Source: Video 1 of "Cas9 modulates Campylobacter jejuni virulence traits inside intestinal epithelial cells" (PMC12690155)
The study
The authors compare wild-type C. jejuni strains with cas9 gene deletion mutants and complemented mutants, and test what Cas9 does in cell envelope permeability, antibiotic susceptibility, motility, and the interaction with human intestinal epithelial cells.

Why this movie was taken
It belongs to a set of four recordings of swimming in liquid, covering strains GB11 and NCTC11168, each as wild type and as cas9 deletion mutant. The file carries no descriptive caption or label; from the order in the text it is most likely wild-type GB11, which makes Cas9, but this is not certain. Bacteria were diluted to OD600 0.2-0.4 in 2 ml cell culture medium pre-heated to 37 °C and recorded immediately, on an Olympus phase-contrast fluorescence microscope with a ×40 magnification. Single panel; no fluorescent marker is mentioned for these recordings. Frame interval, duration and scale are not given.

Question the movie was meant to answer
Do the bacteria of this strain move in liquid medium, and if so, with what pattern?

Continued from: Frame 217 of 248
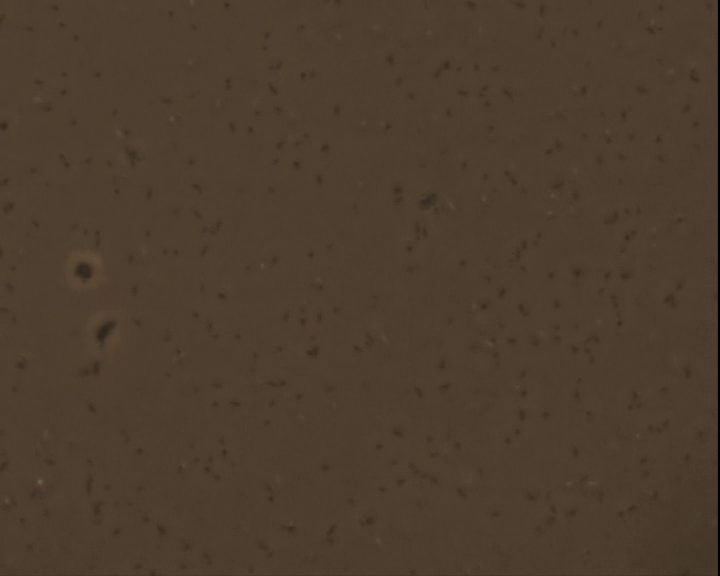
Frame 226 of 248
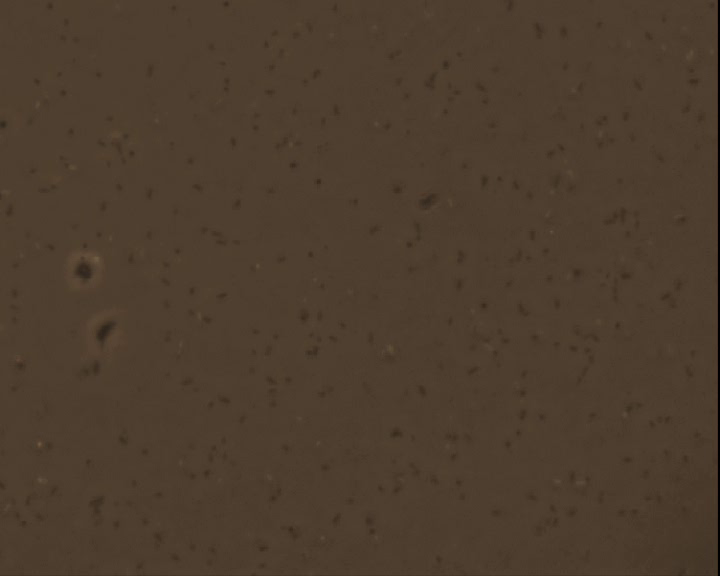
The *C. jejuni* cell that passed the group below the elongated body continues without a break. A small rod, present at every successive moment, carries on down and inward, away from the group, for another four to five cell lengths with no reversal. With the preceding stretch this makes about eight cell lengths on one gently bending heading, at roughly half a cell length per frame. Diffusion would rarely hold a heading this long, so flagellar thrust is the likely cause.

A horizontal rod farther inward also advances, toward the group, while some thirty other followed cells run in various directions. The two darker cells of the group stay behind, a rod to the right of the haloed bodies holds its place, and a pale, out-of-focus cell between them mainly turns more upright. These fixed neighbours are probably adherent or settled. Motility therefore remains uneven among cells: swimmers pass within a few cell lengths of cells that do not move.

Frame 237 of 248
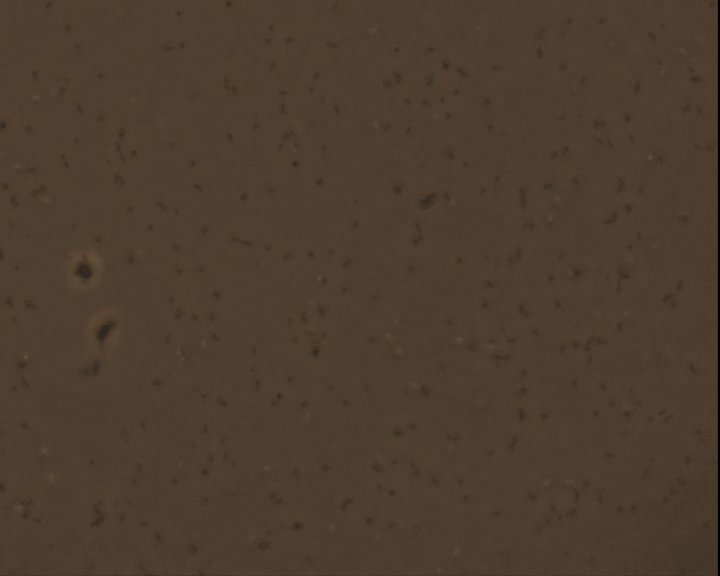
A *C. jejuni* rod swims steadily toward the group below the elongated body, from the inner side. It lies nearly horizontal and advances along its own axis by about three cell lengths, visible at every moment, continuing the course it already held; the two stretches together are too straight for diffusion, so flagellar thrust is the likely cause. A rod only a few cell lengths away holds its place, and so do the two darker cells of the group.

The earlier swimmer, now well beyond the group as a dark, oblique rod, shifts slightly farther, then is lost among faint specks, so focal exit, not a stop, may end its visible run. Below the optical mark, a small dark cell edges up to the lower end of the held rod.

Near the lower edge, an irregular group changes from compact to elongated without travelling, as loosely held cells rocking would. Farther right, rods form a loose ring, probably by chance. Nearly fifty followed cells make directed paths, the longest four to five cell lengths.

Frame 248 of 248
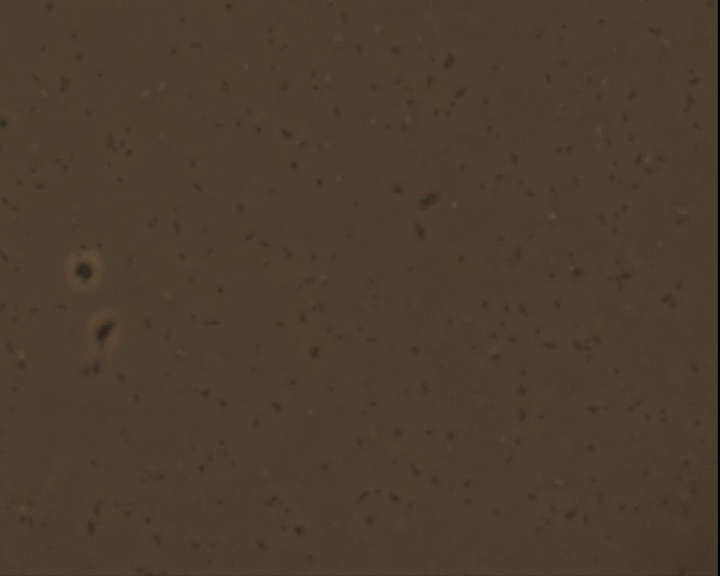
The *C. jejuni* cells finish as they have behaved throughout, with swimmers crossing among neighbours that stay put. The horizontal rod keeps heading for the group below the elongated body, covers another four cell lengths without reversing and ends a few cell lengths short of it. Right of the optical mark, one small rod moves upward by about four cell lengths, passing close to a second cell midway. About forty followed cells make such directed paths.

The rod held below the mark rocks to upright and back to its former slant while a small dark cell lies against its lower end, so held cells can collect visitors. The darker cells below the elongated body stay put. The loose ring near the lower edge comes apart, supporting chance alignment.

Overall, a substantial minority of cells swim, in smooth, often gently curved runs that seldom reverse, at about a third of a cell length per frame. The rest are held or only jiggle. Absolute speed needs the timing and scale, and any role for Cas9 needs the identified mutant recording.

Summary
*Campylobacter jejuni* swims with a flagellum usually found at each pole. From other work, ion-driven motors turn these filaments, and a change of direction swaps their roles (PMC7332011). Here the cells and their displacements are visible, but the flagella are not.

The suspension was a mixture throughout. The two haloed bodies, the two dark specks below the elongated body and many small rods held position to frame 248, probably as adherent or settled cells, or debris. The dark body near the middle is a mark in the optics, since it appears identically in all four recordings of the set.

Among these, a minority of cells swam. In most stretches of about 14 frames, 40 to 55 of some 350 followed paths ran more than about two cell lengths on one heading, with no trend over the movie. Single cells covered about six cell lengths (frames 9–23, 131–146), about eight (210–226) and about thirteen (205–248). Swimmers met held cells, slowed or stopped beside them, and often went on (frames 66–86, 173–226).

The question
Yes: the bacteria move actively. Their paths are far straighter than diffusion gives, headings point all ways, and fixed cells lie among them, which argues against flow and stage shift. In two companion recordings almost no cell (at most three followed paths per stretch) moved like this and the rest only jiggled; the third also contained many swimmers.

The pattern is smooth, often gently curved runs in which sharp reversals are rare, mixed with held and jiggling cells. A typical run advances about a third of a cell length per frame. At an ordinary video rate and a body about 2 µm long, which are guesses, that would be some 15 µm/s, near the mean of about 16 µm/s reported in broth (PMC10790790).

Roughly one followed path in seven was a run. Many cells leave focus too soon to follow, so this is only an estimate of the motile fraction. The strain in each file is not labelled, so this recording alone cannot show a role for Cas9. Another group found that an NCTC11168 *cas9* mutant spread less in soft agar (PMC6109747).

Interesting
1. Held and swimming cells coexist (frames 9–248). This could reflect adhesion, unequal flagellation or viability, or, for some bodies, debris. I am confident of the coexistence, not its cause. Flagellar staining, viability dye and passivated glass, with a flagellum-less mutant as control, would separate these.

2. Swimmers visit held cells and often leave. One rod passed through a group near the lower edge (66–86), one slowed beside the group below the elongated body and swam on (207–226), and another settled against a held rod (173–187). Contact drag, brief adhesion or mere overlap at different depths could explain this. The paths are clear, the contacts are not. Imaging at several depths, with adhesin mutants, would test it.

3. One rod swung about a nearly fixed end without spinning (frames 52–86, 131–187, 237–248). Brownian torque on a cell held at one point, weak motor torque or pushes from visiting cells could do this. The swinging is clear, its cause is not. Comparing swings before and after dissipating the ion gradient, and in paralysed-motor mutants, would separate passive from motor-driven rotation.

